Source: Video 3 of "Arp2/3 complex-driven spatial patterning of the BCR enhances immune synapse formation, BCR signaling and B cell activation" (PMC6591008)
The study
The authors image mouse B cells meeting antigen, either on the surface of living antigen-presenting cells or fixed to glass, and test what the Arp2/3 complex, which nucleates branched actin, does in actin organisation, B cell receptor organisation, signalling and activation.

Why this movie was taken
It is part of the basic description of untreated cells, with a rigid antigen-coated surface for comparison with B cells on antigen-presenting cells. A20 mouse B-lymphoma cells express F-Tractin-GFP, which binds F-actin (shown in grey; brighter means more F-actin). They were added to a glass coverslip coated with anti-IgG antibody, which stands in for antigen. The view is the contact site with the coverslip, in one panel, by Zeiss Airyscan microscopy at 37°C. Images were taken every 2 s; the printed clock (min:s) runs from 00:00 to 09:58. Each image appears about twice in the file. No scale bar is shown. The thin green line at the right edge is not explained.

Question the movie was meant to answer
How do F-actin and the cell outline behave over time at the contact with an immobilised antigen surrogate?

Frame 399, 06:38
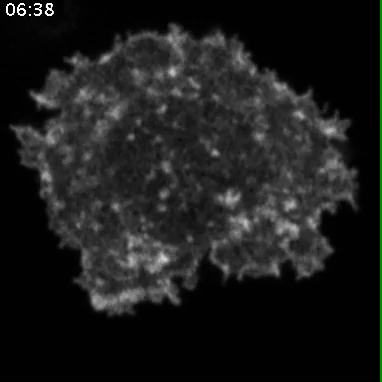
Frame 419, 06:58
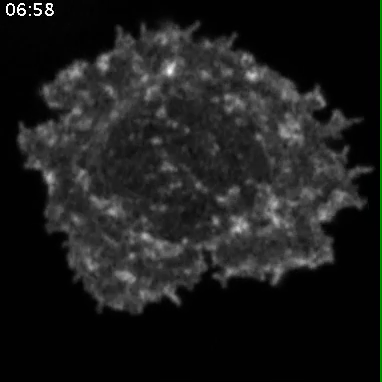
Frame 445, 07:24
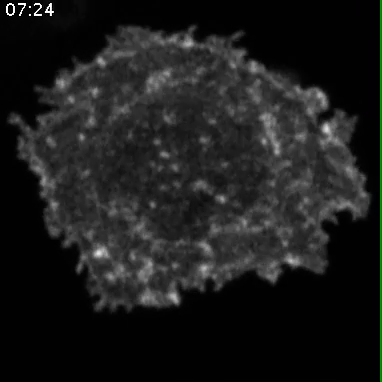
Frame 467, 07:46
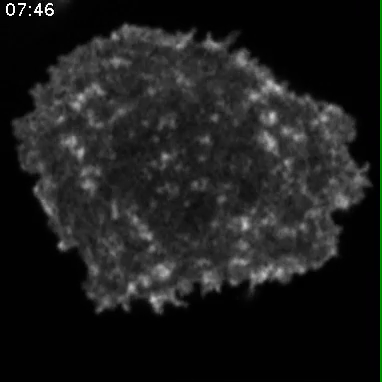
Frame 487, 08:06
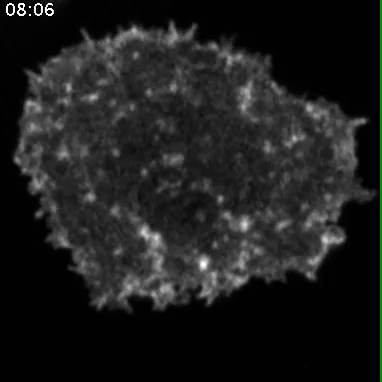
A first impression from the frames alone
An intense stationary focus appears where two lobes had fused. At 06:38-06:58 a narrow notch separates the two lower lobes, and by 07:08 it has closed, with thin actin lines running through the junction. From about 07:58 a very bright compact focus sits at almost the same place as the former notch and holds there to 09:58. The belt around it flows inward fast enough over two minutes to have displaced it visibly. Inference: closing the gap may trap folded membrane, fluid or fresh ligand under the cell, and the seam then recruits actin, as an endocytic or adhesive site would. The delay of nearly a minute suggests slow maturation. The notes describe the closure and the focus but do not link them. It is one example, and other filled gaps do not obviously leave such a focus, so coincidence is possible.

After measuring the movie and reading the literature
Bright fixed actin spot at closed notch
In one spreading B cell, a bright actin spot appears where a notch in the cell edge closes and then stays there, but only 1 of 223 closures left such a lasting spot and an equally persistent one formed with no closure, so closure is not shown to cause it.

First, what counts against the idea. In this one cell, 1 of 223 closure events was followed by an actin focus of 100 s or more (0.3 expected by chance, p 0.30). Two were followed by a focus of 60 s or more, against 2.9 expected. The tests that would settle cause, namely many cells, a membrane or fluid marker and an image of the substrate, could not be run here.

When a B cell spreads on antibody-coated glass, slots between its advancing lobes repeatedly seal. The first reader saw a bright fixed spot where one slot had been, and the pixels confirm it. The slot between the lower lobes is closed by frame 431 (07:10), and a spot stands at the closure point in that frame, 1 px from newly covered glass. It moves inward until about 07:46 and then holds its place, followed to the end of the movie.

The reader's timing needs correction. Contrast jumps within seconds of sealing, sags by 07:42, rises strongly by 08:06, and dips again at 09:24. If the tracker has joined two spots across the 07:42 sag, the immediate timing is lost. Stillness is also less special than it looks: 18% of tracks in the same band are as slow, and a patch-correlation measure found no difference from the surroundings, although it is insensitive.

The seam is not required. A second fixed focus, at (243,225), appears at about 00:30 inside a lobe and recurs at that point, with fades, for nearly the whole movie. Its site was never uncovered, and no closure came within 26 px in the minute before its tracks began. These two sites have by far the most persistent contrast in the last two minutes. Nor do closures generally leave foci. Tracks of at least 30 s began on closure pixels in 17 of 118 cases, against 17.7 expected. Some counts lean the other way without significance: 27 events versus 20.1 for 30 s foci (p 0.10), and 3 of 16 tracks versus 1.7 for 60 s foci (p 0.19).

My best account, an inference, is a rare fixed actin focus that met the seam by chance or because the lamella newly covered that place. What fixes it is untested. Two dark holes with bright actin rims in one Video 8 cell are only an analogy, since no hole is visible here.

The source paper shows this cell in Fig 1F-G and mentions engulfed filopodia, but no seam or focus in what was read. The nearest known result is lamellipodium-derived B cell actin foci, which move centripetally; Arp2/3 foci on membrane sheets mostly last under 5 s. What remains new is one example.

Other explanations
(1) Seam-induced focus (trapped membrane or fluid, or curvature), about 20%. For: contrast jumps within about 4-6 s of sealing, at the closure point; >=30 s excess 27 versus 20.1, p 0.10. Against: 1 of 223; the largest closure, (289,243), left no >=30 s focus and the second largest, (325,113), one of only 30 s; the second fixed focus has no seam. Untested: membrane and fluid markers. 
(2) Ordinary lamellipodium-derived inner focus that stalled, about 15%. For: inward motion 07:10-07:46, and 18% of band tracks as slow. Against: 168 s, when the 99th percentile of track lifetime is 52 s. 
(3) Two successive unrelated spots joined by the tracker, about 5%; the 07:42 dip allows it, and it would remove the immediate timing. 
(4) Imaging artefact or fluorescent debris, about 5%: duplicates were removed, neighbouring actin moves, contrast halves and recovers, and the site was nearly dark before coverage; saturation affects peak values only.

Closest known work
Nearest: PMC10715734 (passages opened): inner B cell actin foci, >=2x local intensity and >=250 nm, derived from lamellipodia and N-WASP/Arp2/3-dependent. Same: size, brightness and origin near the edge. Differs: those move centripetally; minutes-long fixity at a closed notch is not in the passages read. PMC6917489 (passages opened): Arp2/3 actin foci on membrane sheets; most last <5 s; lifetime rises with Src-family or Syk inhibition. PMC8185649 (passages opened): WAVE at saddle curvature, proposed for closing transcellular holes; not a lasting ventral focus, not B cells. Not opened, search listing only: PMC4355629 (T cell foci), PMC3206032 (ventral actin waves). Left as new: one example of a focus on a closed notch that stays for 168 s.

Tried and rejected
Negative or failed measurements: (a) patch-correlation flow, no difference between focus and surroundings, insensitive. (b) First closure test, 299 events, >=60 s 2 versus 3.2 expected, missed the known case and was replaced. (c) Stricter closure test, 68 events, >=60 s 0 versus 1.1 expected, also missed the known case, so not counted. (d) Looser test, 223 events, finds the known case and is the one used. (e) Edge-stall ranking by angle, corrupted by dark interior pixels. (f) One run returned no output. (g) Searches for self-fusion, closure-site actin and topography found no report of this sequence, titles and abstracts only. Could not be run: closures in other 10-min anti-IgG cells (none supplied), membrane or fluid markers, substrate image.

